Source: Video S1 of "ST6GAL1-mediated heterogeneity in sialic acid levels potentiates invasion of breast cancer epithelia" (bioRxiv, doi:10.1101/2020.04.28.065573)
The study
The authors use a fluorescent lectin to sort the human triple-negative breast cancer line MDA-MB-231 into subpopulations with medium or high surface levels of α2,6-linked sialic acid, and compare how they behave in extracellular matrix.

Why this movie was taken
It is one of a pair, one per sorted subpopulation, filmed in the same 3D assay. By its caption this one shows the high α2,6-sialic acid cells; the main text numbers the movies differently (S1A&B), so which subpopulation is shown is not fully certain. Multicellular clusters were formed for 48 h in medium with 4% laminin-rich basement membrane matrix, which coats them, then embedded in fibrillar type 1 collagen. Brightfield, single panel, no fluorescent marker. One image every 10 min for 24 h (145 frames). Total magnification 200X; no scale bar seen in the supplied frames. The small inset at top left is not explained in the paper.

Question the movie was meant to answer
What do the cluster and its cells do in the surrounding collagen over 24 h, as a group and as single cells?

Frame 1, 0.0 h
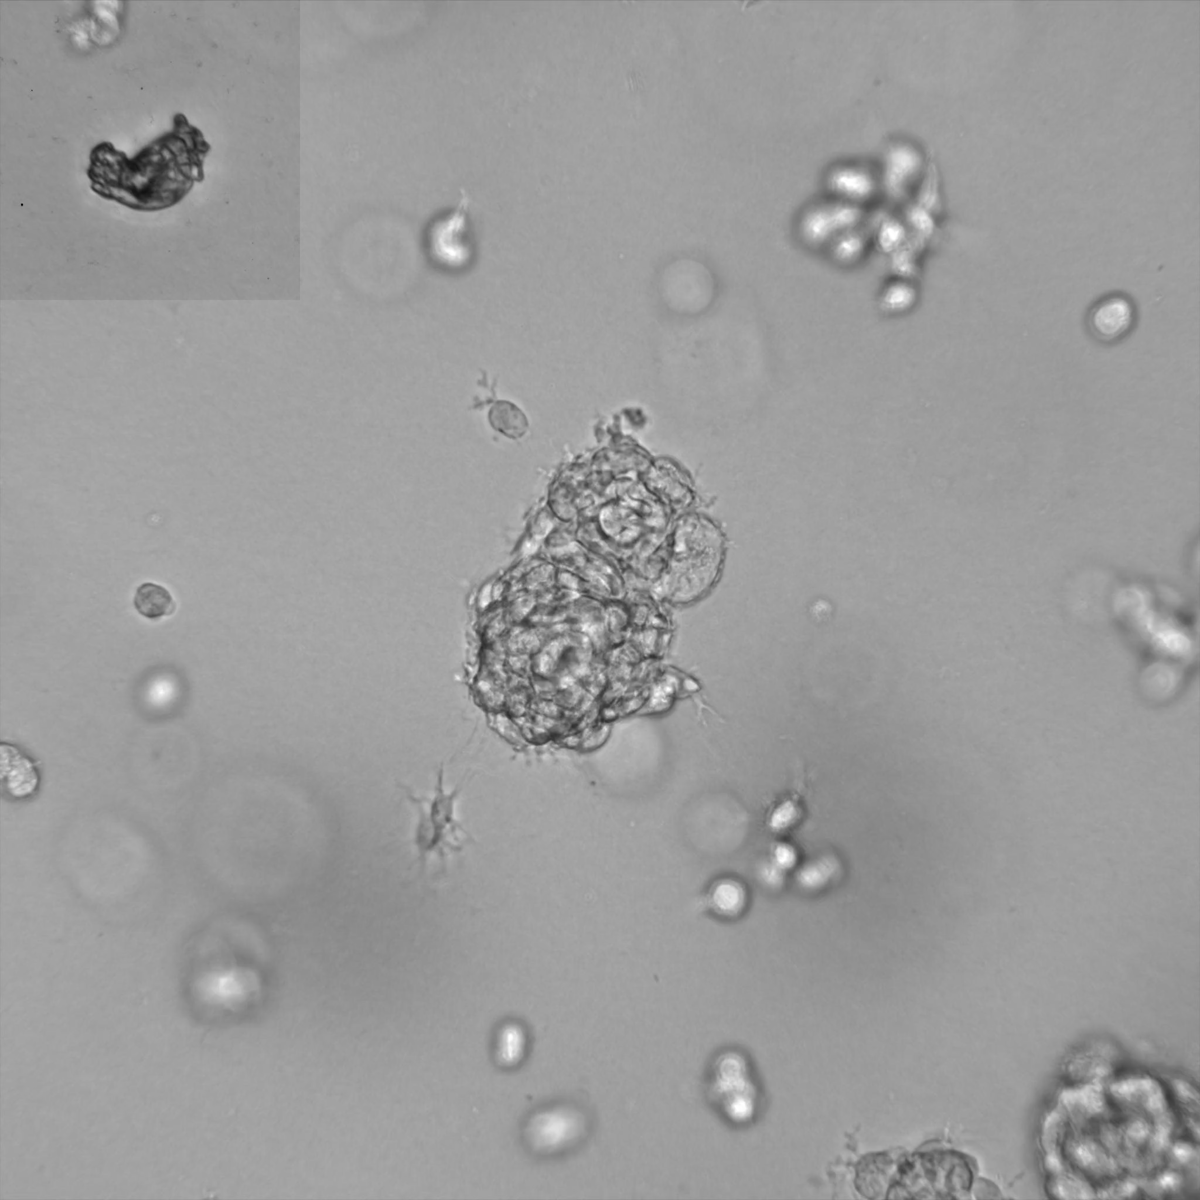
The breast cancer cells here sit in two matrices at once: a laminin-rich coat acquired while they clustered, and the fibrillar collagen now surrounding them. MDA-MB-231 cells are mesenchymal-like and make little E-cadherin, so this cluster probably holds together through weak cell-cell contacts plus integrins bound to shared laminin. To invade, such cells typically extend actin-rich protrusions, grip collagen through β1 integrins, pull with actomyosin, and widen pores with membrane-bound proteases such as MT1-MMP. α2,6-sialic acid caps N-glycans on many surface proteins, including integrins, and in other work alters their adhesion and galectin binding. The experiment therefore asks whether cells at one sialylation level stay together, invade collectively or leave singly.

At the start the cluster is compact and two-lobed, with rounded cells packed tightly and mostly short spikes at its border. Invasion has barely begun: one edge cell on the larger lobe tapers into a pointed, branched protrusion, probably testing the collagen. A smooth-walled, granular bulge on the flank is about twice as long as a rounded single cell; it could be one polyploid or swollen cell, or several cells under a shared surface. Nearby single cells already differ, some round, others with branched processes; one below the cluster is spiky, with fine strands running between it and the cluster, either cell processes or tensed collagen. Whether it left the cluster or was embedded alone cannot be told.

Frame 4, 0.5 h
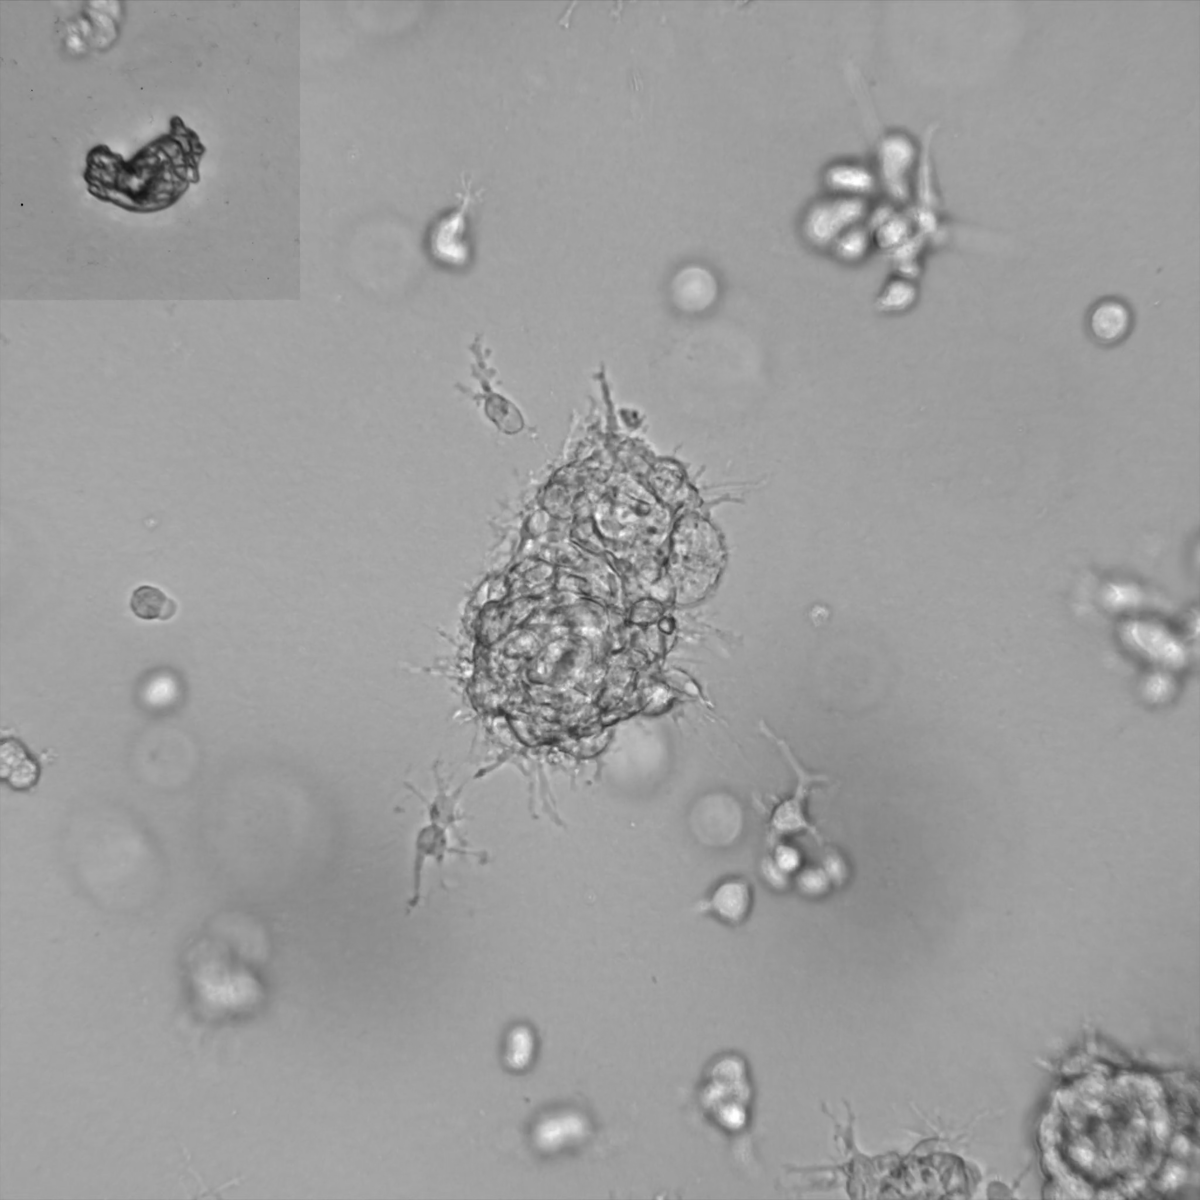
Cells throughout the field are now engaging the collagen, but by reaching rather than moving. Within 30 min the cluster's border goes from short spikes to many slender, sometimes branched processes. The longest rises from the tip of the smaller lobe, while the two-lobed body keeps its shape and no cell visibly leaves. This speed fits actin polymerisation pushing membrane into existing pores. Moving a nucleus through usually takes longer and may need proteolysis. The laminin coat evidently does not block contact with collagen, if it is still intact.

Single cells do the same, so probing needs no cluster. In the small group nearby, one cell sends out a forked process. The branch pointing toward the main cluster lengthens to about two cell-body lengths, while the other shortens, perhaps because adhesions stabilise only one. The spiky cell below the cluster extends a long process away from it. Other single cells stay round, and the large smooth bulge on the flank remains mostly unspiked, so readiness to protrude varies between cells.

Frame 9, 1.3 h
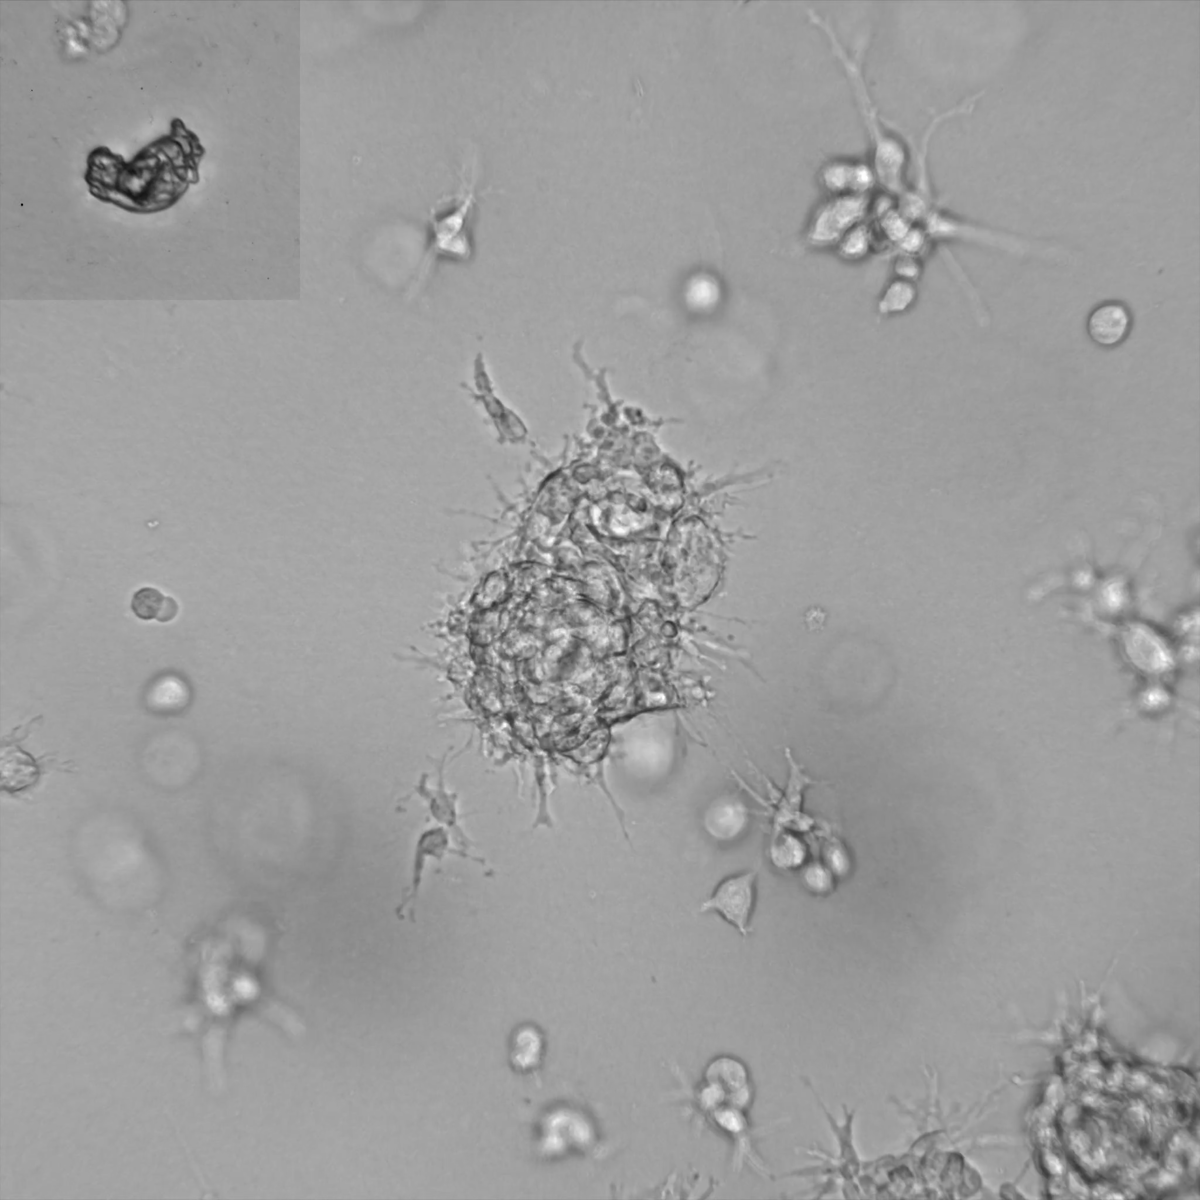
The cells are still mostly probing, but some are now changing body shape as well, as if protrusions have begun to grip and bear load. Around the cluster, processes become longer and more numerous. At the smaller lobe's tip they fork above a narrowing cone of cells, a possible early invasion site. The large smooth bulge now has a few spikes along its outer edge, so its earlier quiet was a delay. No cell clearly leaves.

The single cell beside the smaller lobe narrows from oval to spindle-shaped with little net travel, probably through actomyosin tension along its process. Another changes from rounded to triangular, while several stay round. In the upper small group, processes reach several cell-body lengths in different directions. In the lower small group, the branch I suggested was stabilised by adhesion has shortened and given way to a fan of shorter spikes, so that contact was temporary. The spiky "cell" below now shows two joined bodies, perhaps two cells.

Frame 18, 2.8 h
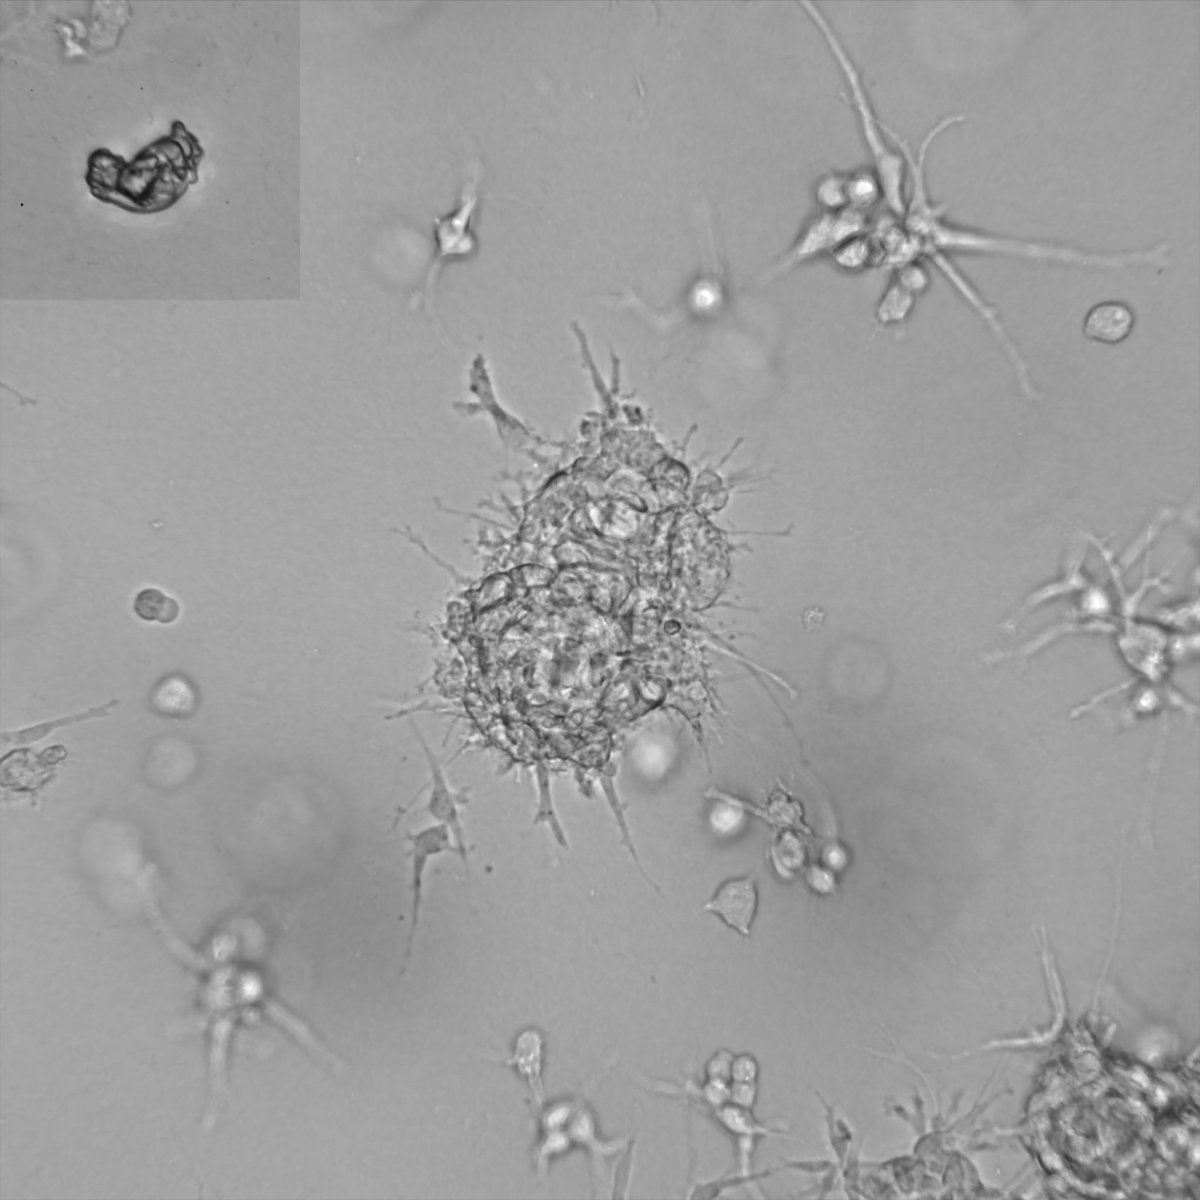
The cells are shifting from short, exploratory spikes to fewer, longer and straighter processes, as if some contacts now hold. In the upper small group, processes thicken and extend far into the collagen, and a formerly blunt cell draws out into a point. Such arms probably combine actin-driven extension with microtubule support and integrin adhesions under tension, though pulling on the matrix is not visible here.

On the smaller lobe's flank, a cell body begins to bulge out at the base of a spike bundle by about 1.7 h and remains there, rounded and attached: a first step outward, not an escape. The tip I flagged as an invasion site lengthens its spikes, but no cell body follows. The neighbouring spindle cell branches with little net travel.

Turnover continues: the lower small group replaces its fan of spikes with a process in another direction. One upper round cell has now clearly sprouted, while others stay round. Clustered and isolated cells still mostly reach without migrating.

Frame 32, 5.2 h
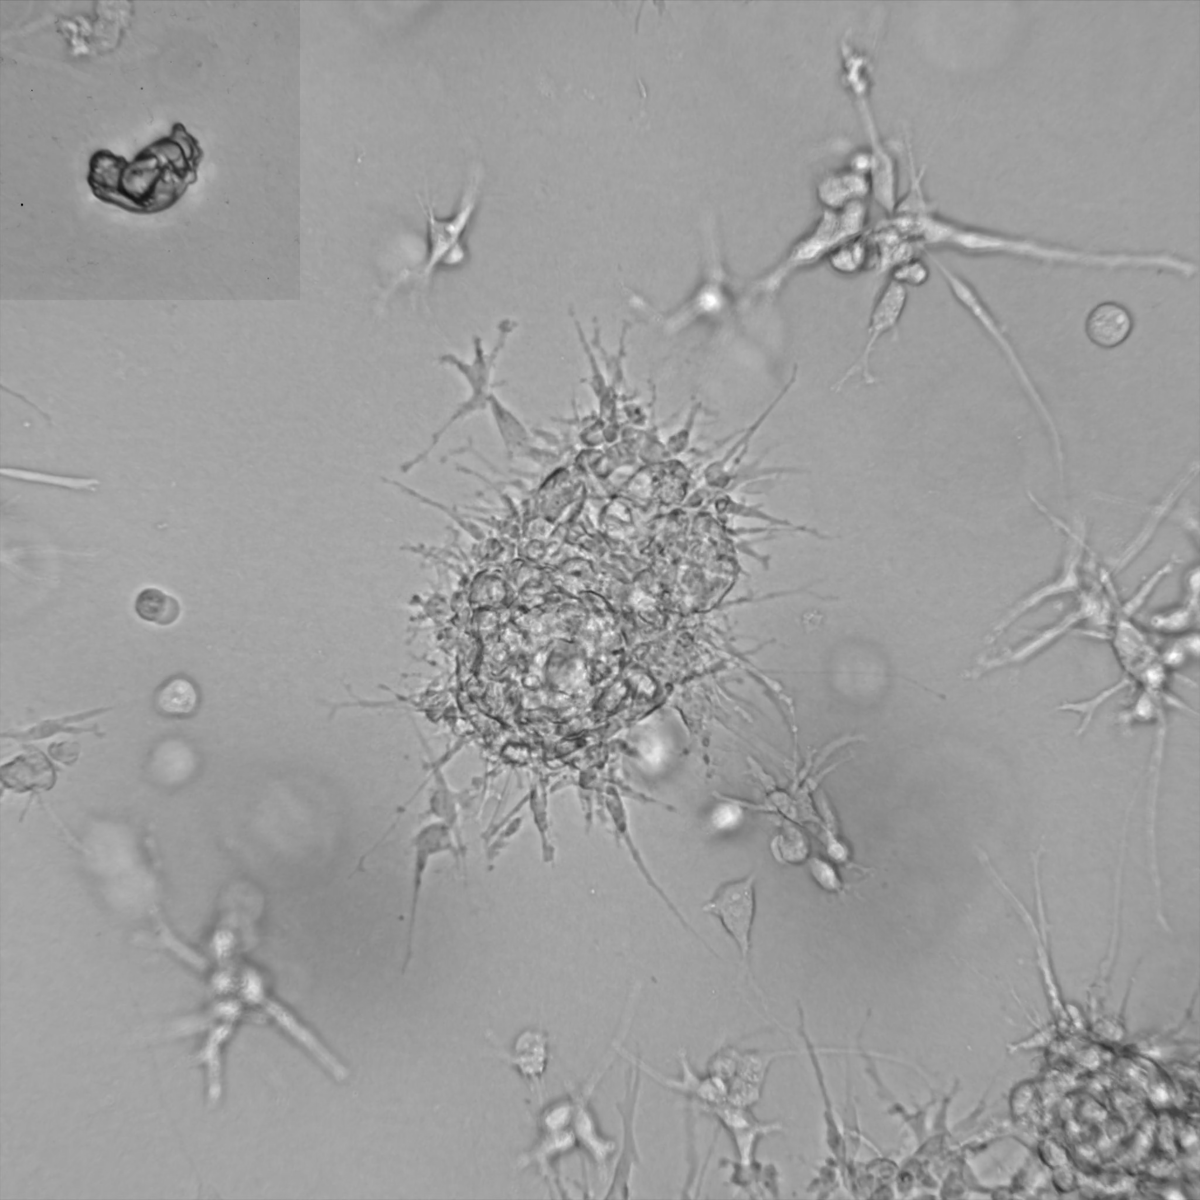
Invasion is spreading around the whole border of the cluster instead of concentrating at one leader site. Spikes are denser on nearly every side, and cell material now fills some of their bases. The rounded cell on the smaller lobe's flank has become a compact, spiky body beneath a long process, so it has changed shape without escaping. Below the larger lobe, a process extends several cell lengths from a thickened base, and a small elongated body lies among the neighbouring processes. Actomyosin probably draws cytoplasm into anchored arms here, while the nucleus may still be held back by collagen pores or attachments to neighbours. The two-lobed core stays intact.

The upper small group is further ahead. On its arm toward cells at the edge of the field, a spindle-shaped swelling, probably the nucleus-bearing body, sits outside the group by about 3.2 h. By 5.2 h only a thin tether joins it to the group while its front reaches the field-edge cells, so this cell has begun to move out. A blunt neighbour draws out into a fork-tipped spindle. The spindle cell beside the smaller lobe now looks like a branched body joined to a triangular base, possibly two cells. Some isolated cells remain round, so their lag persists.

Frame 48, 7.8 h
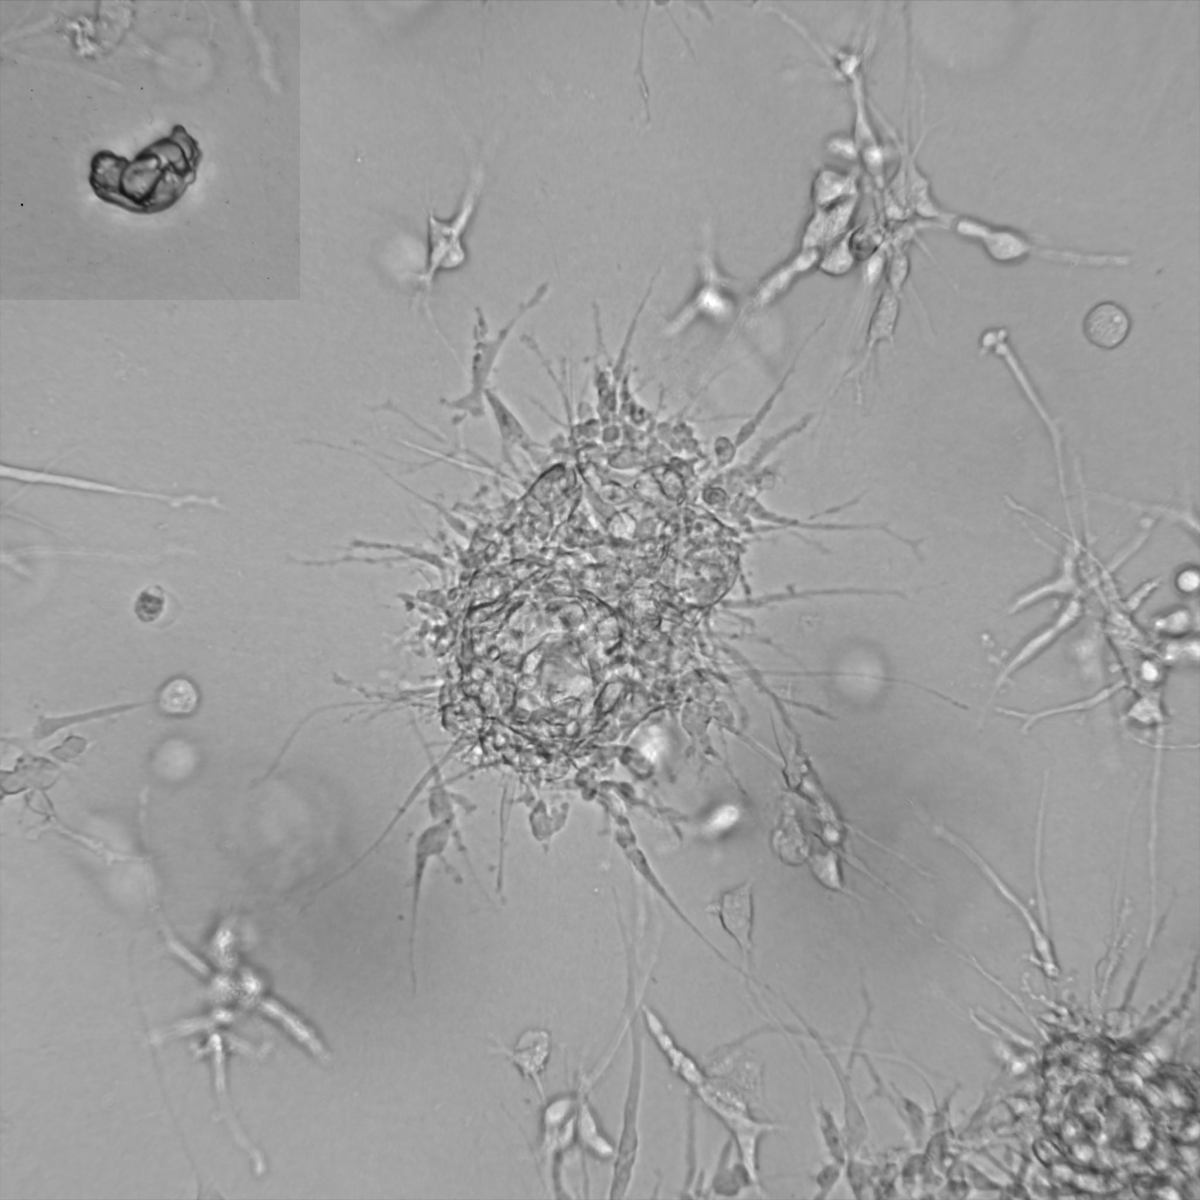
Some cells are now moving their bodies along arms they laid down earlier, and one lets go behind, so invasion is passing from reaching to translocation. The spindle leaving the upper small group slides farther out, and its thin rear tether breaks between 6.2 and 6.3 h. Its rear recoils into a blebbed knob while its long front stays among the field-edge cells. This is the first clear single-cell release in the field, probably by myosin tension exceeding rear adhesion. In the same group, a rounded swelling appears well out along the thick outer arm late in the interval as its tip draws back, probably a nucleus and cytoplasm hauled forward by actomyosin, with the arm serving as a path through the collagen. Below the larger lobe, an elongated body likewise occupies a process base but stays attached.

The cluster's processes lengthen on several sides, and small rounded bodies fill the spike bases at the smaller lobe's tip. This supports the invasion site I flagged, though some may be blebs. The core stays intact, without a clear escape from the cluster itself. One rounded doublet shrinks into a small granular body, possibly dying, while other cells remain round.

